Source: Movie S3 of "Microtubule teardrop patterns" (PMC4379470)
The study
The authors work in vitro, without cells, motor proteins or associated proteins. They polymerise purified porcine brain tubulin with GTP, dilute it to a chosen concentration, and press a small droplet (about 1.5 µL) under an 18 mm coverglass into a liquid layer about 5 µm thick. They ask how microtubules, which are stiff rods, arrange themselves when liquid flow acts on them.

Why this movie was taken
It is the moderate case in a comparison of three tubulin concentrations (about 400, 100 and 25 µM); here it is about 100 µM. A small fraction of the tubulin carries rhodamine, so microtubules appear bright on a dark background in fluorescence microscopy, at about 25°C. Single greyscale panel. The supplement gives an 800 µm square field and playback at 10 times actual speed; the file's frames are not square, so the exact scale is unsure. No clock or scale bar is visible, and the time after mounting is not stated.

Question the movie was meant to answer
At this concentration, how are the microtubules arranged, and do their shape and position change over time?

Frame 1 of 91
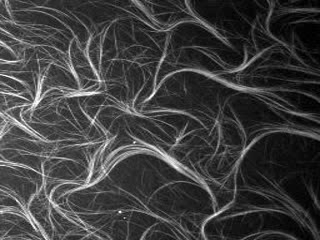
Microtubules here are the only structural players: hollow polymers of purified α/β-tubulin, assembled with GTP and carrying a little rhodamine-tubulin. No motors can slide them and no associated proteins can crosslink them. From other work, a single microtubule is so stiff that thermal motion barely bends it over tens of micrometres, and it grows and shortens at its ends by GTP-driven dynamic instability. In a layer only about 5 µm deep, the filaments must lie nearly flat, so liquid flow can carry, align, gather or buckle them. The movie asks whether the arrangement formed at about 100 µM tubulin holds its shape and place.

At the start, the microtubules already form a loose, uneven network of bundles. Thick, gently arched bundles fray into finer strands at their ends, merge at Y-shaped junctions, and leave areas between them with few filaments. Many bundles look longer than a typical single microtubule, so they are probably staggered, overlapping filaments. Their arcs and sharp kinks are more than thermal bending should give, which suggests that flow, perhaps during mounting, pushed and compressed them; crowding may help hold neighbours together. Alignment is local, with no single direction shared across the field. One frame cannot tell whether the network is still moving or has settled.

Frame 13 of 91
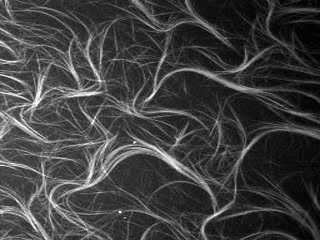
The network is nearly at rest over this interval. Most bundles keep their arcs, kinks and Y-shaped junctions, and the sparse areas between them neither fill nor widen. The one exception is the right-hand bundle bordering the sparse region: its arched part has crept outward by about 0.4% of the field height, a few micrometres if the stated scale holds, while the crowded side does not move. Any force now acting is therefore weak or local, and most of the pattern was set earlier, probably during mounting.

A free, elastic microtubule should straighten once the force stops, although a very long one does so slowly against liquid drag. Here the curved bundles show no visible straightening, so entanglement, crowding by neighbours or contact with the glass probably holds them, and the creeping bundle moves toward more curvature, which recoil alone would not produce. Individual filament ends cannot be followed within the bundles, so tubulin may still be exchanging there without changing the overall architecture.

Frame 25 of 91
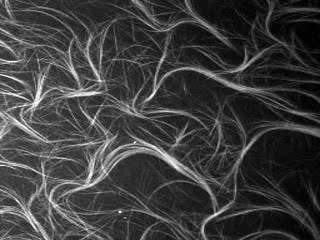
The microtubule network begins to deform on its sparse side. From about frame 20 the right-hand bundle, the upper-right arch and the arch by the lower-right junction all bulge further, by about 0.4–0.8% of the field height, and the large central arch rises slightly, while their feet and the crowded side hold. Stiff filaments do not bend further by themselves, so these arches are under load: probably liquid flow pushing them sideways, or compression along their length. The small bright specks, probably tubulin aggregates, stay put; they may be stuck to the glass or caught in the network, so they do not show that the liquid is still.

The sharp bend just above the lower-right junction is informative. A continuous elastic filament would store much bending energy there and tend to open the angle, yet the angle does not change while the arches nearby move. Either its neighbours or the glass hold it, or it is not one bent filament but separate microtubules meeting at an angle, perhaps with a damaged lattice.

A few micrometres of end growth or shortening would still be hard to see at this magnification.

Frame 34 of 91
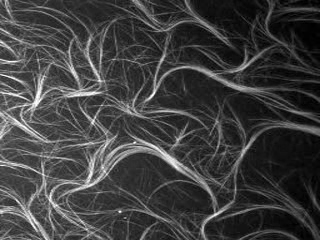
The sparse-side microtubule bundles keep bending outward. The right-hand bundle, the upper-right arch and the arch by the lower-right junction each move by another 0.3–0.6% of the field height in the same direction, and the central arch by about half as much. Their feet, the sharp lower-right bend and the crowded side stay where they were, so bundles are bowing between fixed points and are not drifting as a whole.

A short, apparently isolated strand beneath the upper-right arch stays in place while the arch rises away from it. If liquid flow is pushing the arches, this strand must be held by the glass or by filaments too faint to see; if the arches are instead compressed along their length, an unloaded strand would be expected to stay behind. Its stillness does not decide between these. Above the shoulder of the right-hand bundle, a fine strand now stands clear with its far end apparently free, so the bundle's outer filaments are beginning to separate there.

The bundles show no clear loss of rhodamine signal, which argues against large-scale depolymerisation, though balanced growth and shortening remain possible.

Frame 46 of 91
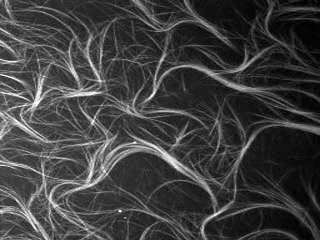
The microtubule bundles on the sparse side are being rearranged as well as bent. The arches bulge by a further 0.3–0.9% of the field height, and the neck above the lower junction shifts toward the crowded side by up to 0.6%, with the largest movement at the shoulder of the right-hand bundle. There the outer strands come apart from the main bundle: a fine strand with an apparently free end swings away from it, and a second, arched strand stands off with a clear dark gap. Further along the same bundle, beyond the shoulder, strands that were separate draw into one narrower, brighter bundle.

Peeling and packing therefore happen along one bundle at the same time. Without crosslinking proteins, filaments can slip past each other, so a bundle bent more sharply probably sheds outer strands where curvature is greatest and gathers them where it runs straight. The lower-right junction and its sharp bend stay put, which suggests they are anchored by the glass or by neighbours. The sparse region does not visibly gain filaments, so neither transport nor new assembly is noticeably filling it.

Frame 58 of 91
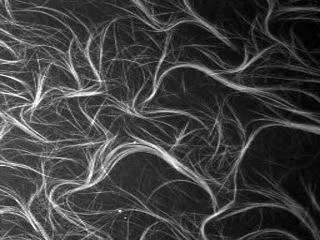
The sparse-side bundles are still creeping, but more slowly. The upper-right arch, the arch by the lower-right junction and the shoulder of the right-hand bundle each advance by about a quarter of a percent of the field height, and most of the further change is in the loose outer strands, which continue to rise from the right-hand bundle and widen the gap.

The tangle between the large central arch and the right-hand bundle behaves differently. Short strands there cross at steep angles, and they neither rotate into line nor join the neighbouring bundles, nor do they follow the moving arches beside them. In other work, sufficiently crowded stiff rods tend to align because parallel packing leaves each more room to move. Here that reordering is absent or too slow to see, probably because long filaments block one another's rotation or touch the glass; some may also simply cross at different depths. The network is thus a mixture: an arrested tangle next to arches that are still being deformed. No motors are present, so the slow bending must come from outside the filaments, such as flow or compression, or from their growth.

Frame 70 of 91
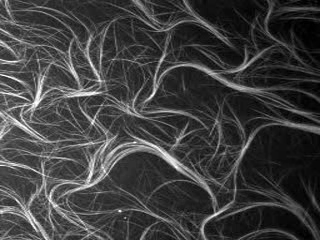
The microtubule arches on the sparse side creep on a little further, by 0.1–0.4% of the field height, while the central arch, its forks and the steeply crossing short strands show almost no change.

The central arch shows what kind of structure is being bent. Its microtubules run as several nested strands that separate on the left flank and pack tightly on the right. It has risen slightly since the recording began, by a little under 1% of the field height, between a left hook and a lower-right junction that have not shifted. A bundle pushed along its length could buckle and partly split this way if its filaments can slip past one another, although filaments swept sideways by flow could look similar. If it stores bending energy, it should push its ends apart and flatten; it has instead become slightly taller. Resistance from neighbours or the glass probably anchors its ends, and some load has kept it from relaxing. Its near-stillness in this interval does not show that it is free of stress.

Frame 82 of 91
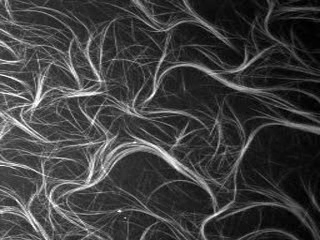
The microtubule network pauses. The sparse-side arches, which had been bending outward, have nearly stopped, and only the shoulder of the right-hand bundle still shows a slight advance. Whatever was loading them has weakened or come into balance with bending stiffness and drag; the arches keep their acquired curvature and do not spring back, so they are either still held or recoil too slowly to see.

The uneven distribution of filaments persists. Microtubules remain crowded on the left, with many fine strands between the bundles, and sparse on the right, where bundles border nearly empty regions. Individual tubulin dimers should diffuse freely between these regions, but long polymers spread very slowly, especially when entangled, so earlier flow could have gathered filaments unevenly and left them that way. Uneven illumination may exaggerate the difference in background haze, but not the difference in visible strands.

For the movie's question, microtubules at about 100 µM form curved, locally aligned bundles with gaps between them. The overall pattern has persisted so far, while the sparse-side arches have slowly changed shape and position. No tracer shows the liquid, so flow remains an inference.

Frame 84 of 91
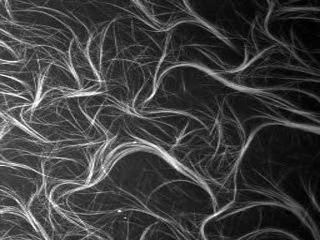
The microtubule network appears to be starting to move again after its pause. Over these two frames the right-hand bundle and the arch by the lower-right junction shift outward by about 0.2% of the field height, roughly a micrometre, in the same direction as before; the upper-right arch moves less, and the isolated strand beneath it and the crowded side hold their positions.

The shift is only just above flicker, so the interval alone proves little. Its direction and its appearance in separate bundles together suggest a common load, perhaps a small renewed flow, more than independent slipping of one bundle. Nothing snaps or breaks, and tubulin exchange at filament ends cannot be judged over so short a time.

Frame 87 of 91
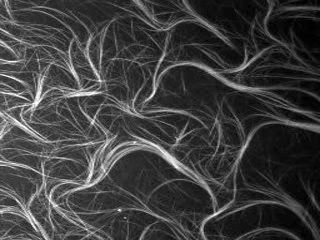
The microtubule arches lurch outward in two abrupt steps, between frames 84 and 85 and between frames 86 and 87, together moving by about 0.4–0.6% of the field height after a long pause. The central arch rises too, and strands that curve the opposite way near the upper edge shift in the same direction, while the crowded side moves far less. A displacement shared by oppositely curved bundles at the same moment is better explained by a common push, such as a pulse of liquid flow or a small movement of the coverglass, than by each bundle growing or buckling on its own. Missing recording time at these frames could also make a gradual motion look sudden.

The small cluster just above the right flank of the central arch stays put. Here a short, stubby bundle meets a thin curved strand at a brighter point. In other work, motors can gather filaments into asters (PMC6037785). In this motor-free sample the strands are not drawn in and the meeting point does not tighten, so it is probably a passive crossing, perhaps held by the glass.

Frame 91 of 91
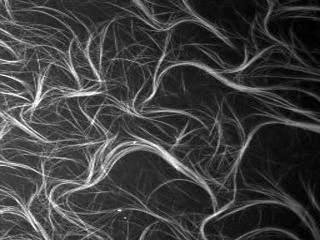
The microtubule network is quiet again in the last frames; the arches stay in their newly bent positions and do not spring back. The thin curved strand in the sparse region under the central arch shows how slow recoil can be. It is probably one or a few microtubules, with little visible support along its length, and its bend does not open here; over the whole recording it has risen by nearly 1% of the field height along with the larger arches. Elastic recoil should straighten it, but the time needed rises steeply with length, probably to minutes for strands over 100 µm, so drag may explain its shape as well as adhesion or faint neighbours would.

At about 100 µM, then, curved, partly bundled microtubules keep their overall pattern, but they do not all keep their shape and position: the arches beside the sparse areas have bent further by about 3% of the field height, the central arch by about 1%, and the crowded side hardly at all. Something was still loading the filaments during the recording, probably flow, though the liquid itself was not seen. Comparison with the denser and sparser samples is needed to test whether crowding is what preserves the crowded side.

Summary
Purified microtubules, with no motors or crosslinkers, are stiff rods confined in a thin liquid layer, so flow and crowding probably set their arrangement. At frame 1 they already form curved, frayed bundles that meet at Y-shaped junctions, with sparse gaps between. From frame 1 to 91 this architecture persists, with no visible breakage or large-scale loss of polymer.

The sparse side slowly deforms within it. The upper-right arch, the right-hand bundle and the arch by the lower-right junction bulge outward by about 2.5–4% of the field height, roughly 15–30 µm if the stated scale holds, and the central arch by about 1.3%, while feet, junctions and the crowded left side hardly move. The right-hand bundle begins to creep before frame 13; the others follow from about frame 20. Movement is fastest until about frame 46, slows, and nearly stops from frame 70 to 82. It resumes with two abrupt steps between frames 84 and 87. Frame timing is uncertain, so I give no speed.

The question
At about 100 µM, the microtubules form wavy, locally aligned bundles with no single direction across the field. Many keep their shape and position, especially where filaments are crowded, but the arches beside the sparse areas bend further, and one bundle is rearranged: outer strands peel from its shoulder while others pack together further along.

The movie answers clearly on arrangement and partly on stability: the pattern persists, with slow local deformation. It does not show how the bundles formed, or whether flow causes the remaining movement.

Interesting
1. The arches become more curved instead of straightening, so something still loads them: residual flow, or compression from filament growth or neighbours. All three large arches already bow the same way, so their shared direction alone is weak evidence. The late steps say more, because oppositely curved strands move the same way at the same time, which favours a common push by flow or a coverglass shift, unless recording time was dropped there. I am sure of the movement and unsure of the cause. Tracer beads would reveal flow; sealing the chamber and stabilising the filaments with taxol would help separate it from growth.

2. The upper-right arch lengthens by about 9% along its contour between feet that hardly move. Microtubules should not stretch that much, so filaments are probably sliding past one another or being fed in through the feet; growth could add length. The visible peeling and packing in the right-hand bundle shows that filaments can part and regroup without crosslinkers. I am moderately sure of the lengthening. Sparse labelling with bright marks along filaments, with and without a crosslinker such as PRC1, would show sliding directly.

3. The crowded left side holds while the sparse side creeps. Within the sparse side, a short isolated strand, a tangle and a small cluster also stay put beside moving arches, so local anchoring probably matters as well as crowding. The supplement reports filaments fixed to the glass among flowing ones in Movies S1 and S2, but flow may simply differ across the field. Mapping bead motion and filament density together, on passivated glass and at several tubulin concentrations, would separate crowding, adhesion and flow.

